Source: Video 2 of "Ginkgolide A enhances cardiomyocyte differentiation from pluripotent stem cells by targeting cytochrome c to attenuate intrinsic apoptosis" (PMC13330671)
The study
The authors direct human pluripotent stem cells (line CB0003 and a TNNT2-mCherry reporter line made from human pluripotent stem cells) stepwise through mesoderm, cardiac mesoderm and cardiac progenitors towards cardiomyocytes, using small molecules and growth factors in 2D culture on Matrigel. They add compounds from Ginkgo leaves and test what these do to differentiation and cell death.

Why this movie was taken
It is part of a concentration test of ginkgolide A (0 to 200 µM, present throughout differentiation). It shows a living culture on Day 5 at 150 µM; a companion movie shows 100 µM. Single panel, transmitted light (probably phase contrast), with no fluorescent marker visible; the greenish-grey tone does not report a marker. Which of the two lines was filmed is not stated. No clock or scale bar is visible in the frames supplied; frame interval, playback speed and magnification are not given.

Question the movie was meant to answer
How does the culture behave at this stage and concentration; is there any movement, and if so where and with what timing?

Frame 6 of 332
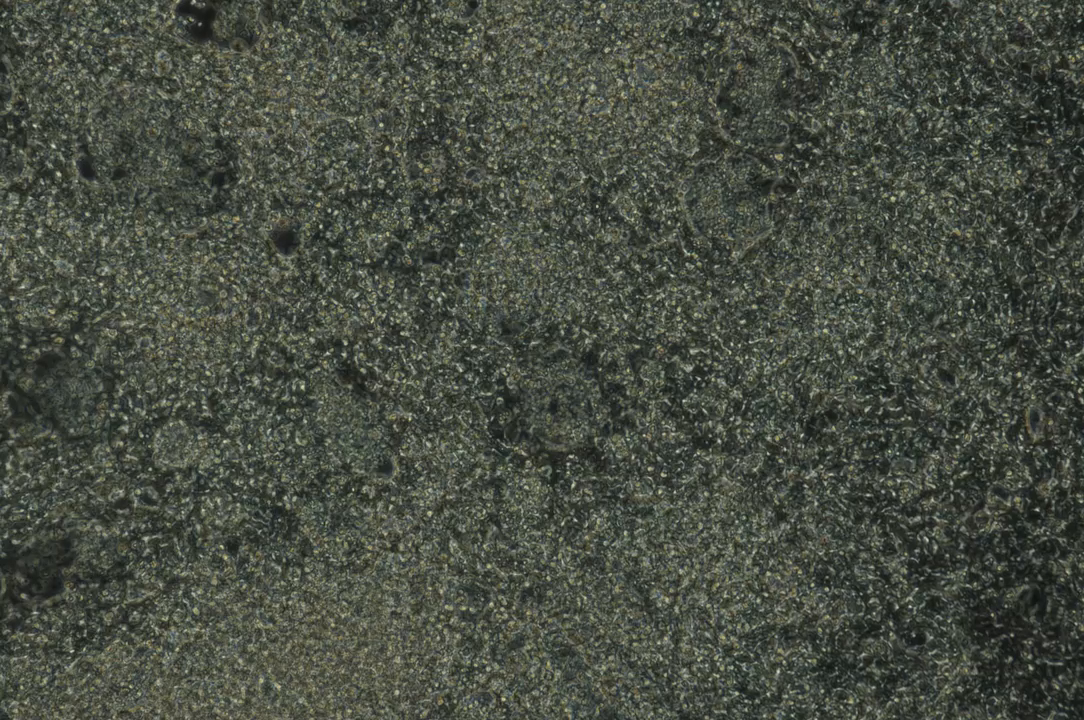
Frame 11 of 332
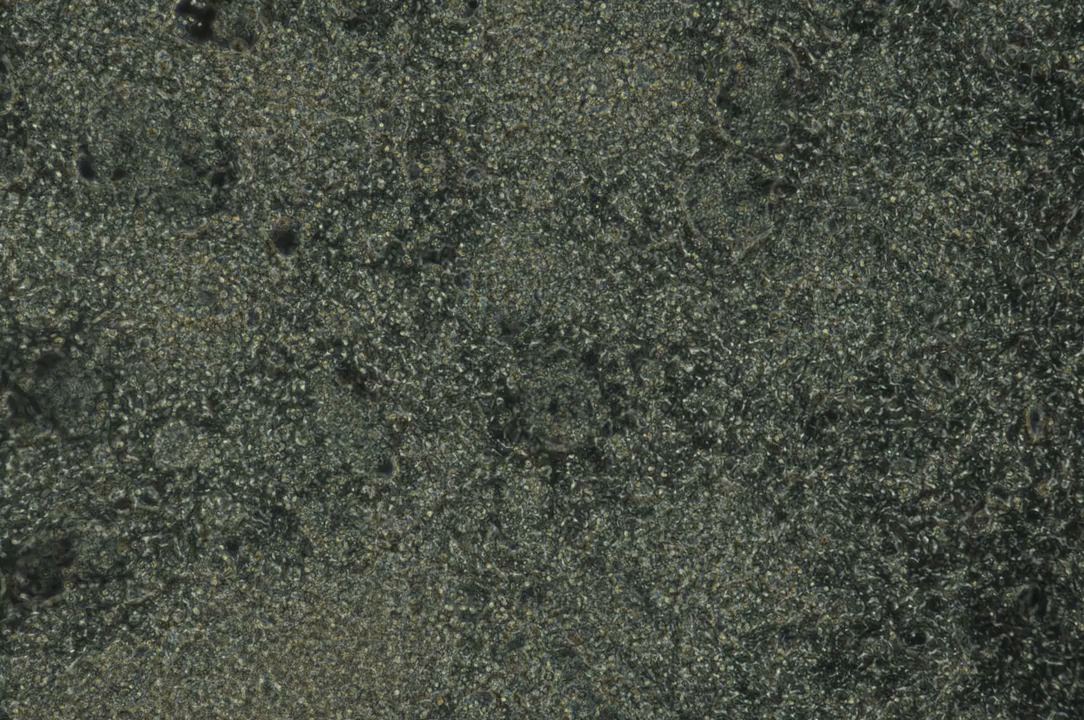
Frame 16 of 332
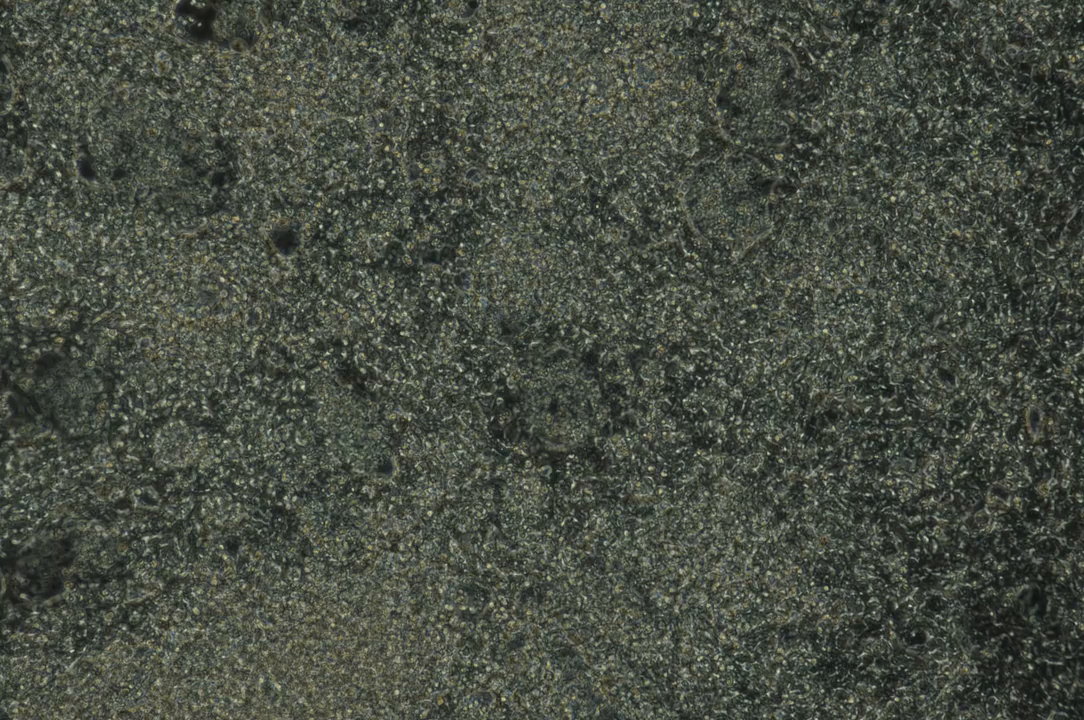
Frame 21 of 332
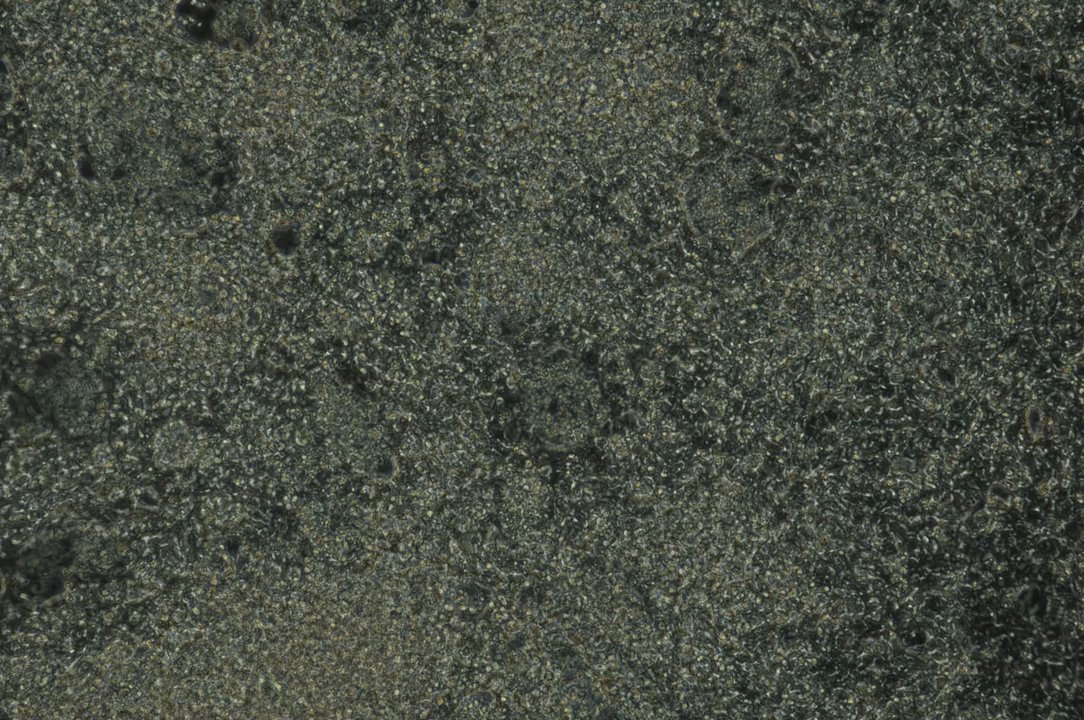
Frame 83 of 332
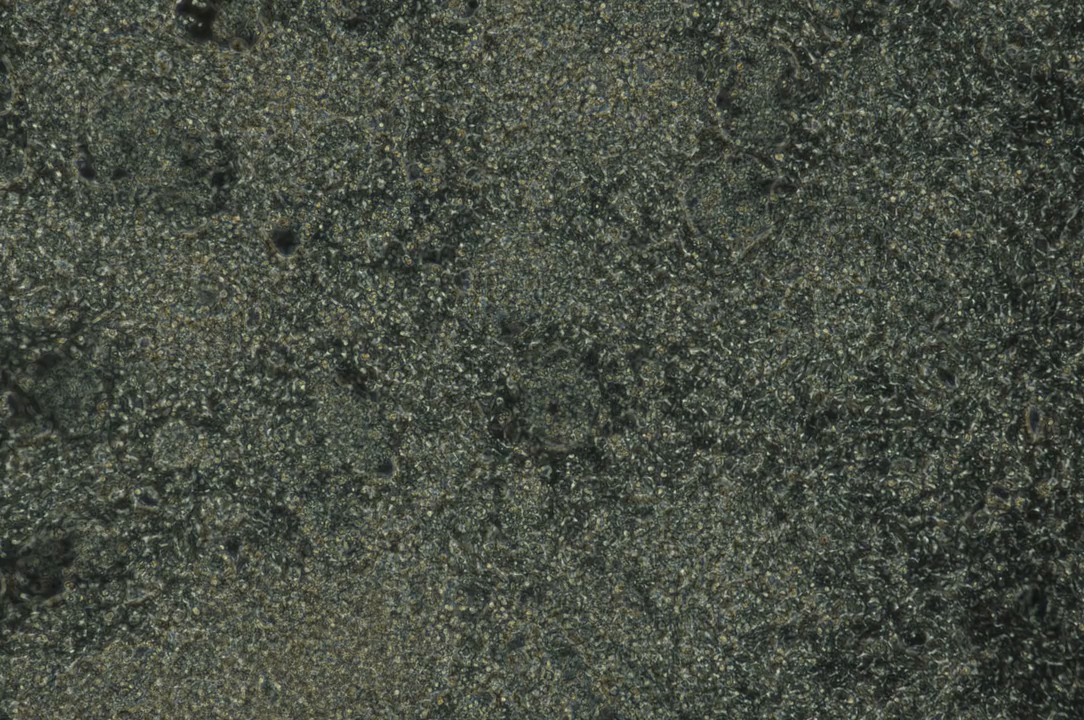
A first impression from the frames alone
The delay across the sheet looks like a step and not a smooth travelling wave. Frame-by-frame notes: the looser cells are tugged at frame 5-6. Cells beside the central cluster and cells around the rounded cluster on the opposite side both follow about four frames later, although they lie at different distances from the sparser side. The far corner follows at about six. In the first beat the looser cells reverse at about frames 8-9, just when the packed cells start to move. Inference: the first tug may be passive traction from a patch outside the field, and most cells in view may then activate almost together. Conduction inside the field would be faster than the six-frame crossing suggests. The alternative is a slow-conducting zone between sparse and packed regions. This weakens the simple wave reading in the notes. The movement is too small to judge by eye in the contact sheets.

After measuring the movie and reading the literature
Beat crosses the sheet as a wave
In one movie of early human heart cells, cells on one side are first pulled and stretched and then contraction spreads across the view in a graded order, so the apparent jump in timing mostly comes from measuring distance in the wrong direction.

When a sheet of heart cells beats, a cell can move because it shortens or because a neighbour pulls it. The first reader suspected that the beat seems to cross this field because a passive tug is followed by almost simultaneous activation. The tug is there; the large step is not.

What cannot be tested comes first. The movie has no calcium or voltage signal, clock or scale, and there is no untreated control. Excitation, an origin outside the field and any effect of ginkgolide remain untested.

The timings are real: in the first beat, looser lower-right cells speed up around frames 6-7, cells by the central and left rounded clusters around frame 9, the top-left corner around frame 11. The first tug looks passive: the lower-right patch expands as it moves, in 15 of 15 beats, before the strip above it contracts. Many other blocks also expand before contracting (113 of 172), which may be ordinary relaxation, so I claim traction for this patch only.

I then mapped when regions begin to contract rather than move. Onset rises from lower right to upper left, with R2 0.88. Both slopes have that sign in 15 of 15 beats, and a plane beats synchrony in 15 of 15. It also beats a single step in 15 of 15, but encoded synthetic movies showed that this is weak evidence, since a plane wins even for a true step. The useful test adds a step to the plane: this helps the synthetic step, not the synthetic wave, and not the real average; in single beats the plain plane wins in 12 of 15. Only a four-frame step was simulated, so a smaller local delay remains possible.

The illusion has a simple cause. Distance was judged from the sparser side, but the front travels mostly upwards. The plane predicts 3.36 and 4.09 frames at the two cluster sites; 3.31 and 4.07 were measured.

Some results disagree. The lower-left patch starts 1.5 frames before prediction, with large scatter. Upper-right and left clusters are almost simultaneous (same order in 10 of 15), followed by a 1.75-frame lag to the top left. Only 172 of 486 blocks were usable.

The 100 µM movie also has a graded strain phase (1 of 1), but onset and stretch were not tested there.

The passages and five figures I read in the paper report only that beating starts on Day 5. Contraction waves with suggested passive stretch are known in human heart-cell sheets (PMC7511828). This is most likely an ordinary contraction wave. Calcium imaging at a known frame rate, with and without blocked myosin, would separate excitation from traction.

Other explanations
1. Near-simultaneous activation after a passive tug (first reader's preferred reading): a plane beats synchrony in 15 of 15 beats and also after removing both extreme corners (0.455 against 0.77); the simultaneous synthetic gives SD 0.23. For it: the upper-right and left clusters differ by only 0.25 frame. About 0.07.
2. Slow zone giving a local step on top of a wave: plane+step wins in 3 of 15 beats and loses in 12; left to top-left lag is 1.75 frames where the plane predicts about 1.4. Steps smaller than 4 frames, or along another boundary, were not simulated. About 0.2.
3. Compression lag: residual correlation with amplitude -0.17; the simultaneous control rules it out as main cause at the compression tried. About 0.03.
4. Uniform excitation with variable excitation-contraction delay (PMC7511828) or mechanical heterogeneity on rigid plastic (PMC9299844): cannot be tested without dye or electrodes. About 0.1. These overlap and do not sum to one.
5. Early expansion is only relaxation from the previous beat: 113 of 172 contracting blocks expand before their own onset, so expansion elsewhere may be ordinary re-lengthening. In the lower-right patch it appears as a sharp burst at t = 0 to 1.5 with matching fast movement, which favours traction. About 0.1 for that patch.

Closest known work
Nearest: PMC7511828 (opened, passages): motion vectors plus field potentials in human iPSC heart-cell sheets under phase contrast; contraction waves follow pacing, spontaneous contraction starts at multiple sites, passive stretch of a central region is suggested. Same: label-free contraction waves and passive stretch. Left as new: only an ordered spontaneous front, with stretch beside it, in a Day 5 sheet.
PMC9299844 (opened, passages): on rigid plastic, multiphasic motion despite uniform action potentials; model in which weaker cells are stretched by stronger neighbours. Same: motion is not activation. Differs: local heterogeneity rather than a front.
PMC5059139 (opened, passages): calcium waves at the first beats in mouse embryos and in day 7-8 mouse ESC cultures. Same: propagated activity at the start of beating. Differs: mouse, calcium.
PMC9541716, PMC10487143: search results only, not opened.

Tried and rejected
Frame-to-frame block motion was dominated by codec steps; replaced by displacement against a median reference with beat averaging. First synthetic control discarded: 52-61% static blocks against about 18% in the movie, and a mode mixing contraction with relaxation; replaced. Speed-onset maps mix tug and contraction. Radial origin no better than a plane (0.484 against 0.455). My earlier argument 'a plane beats a single step' was withdrawn as decisive, because it also does so on the synthetic step movie. Early expansion as a field-wide precursor was dropped because relaxation can give it. No physical speed: no scale or frame rate.

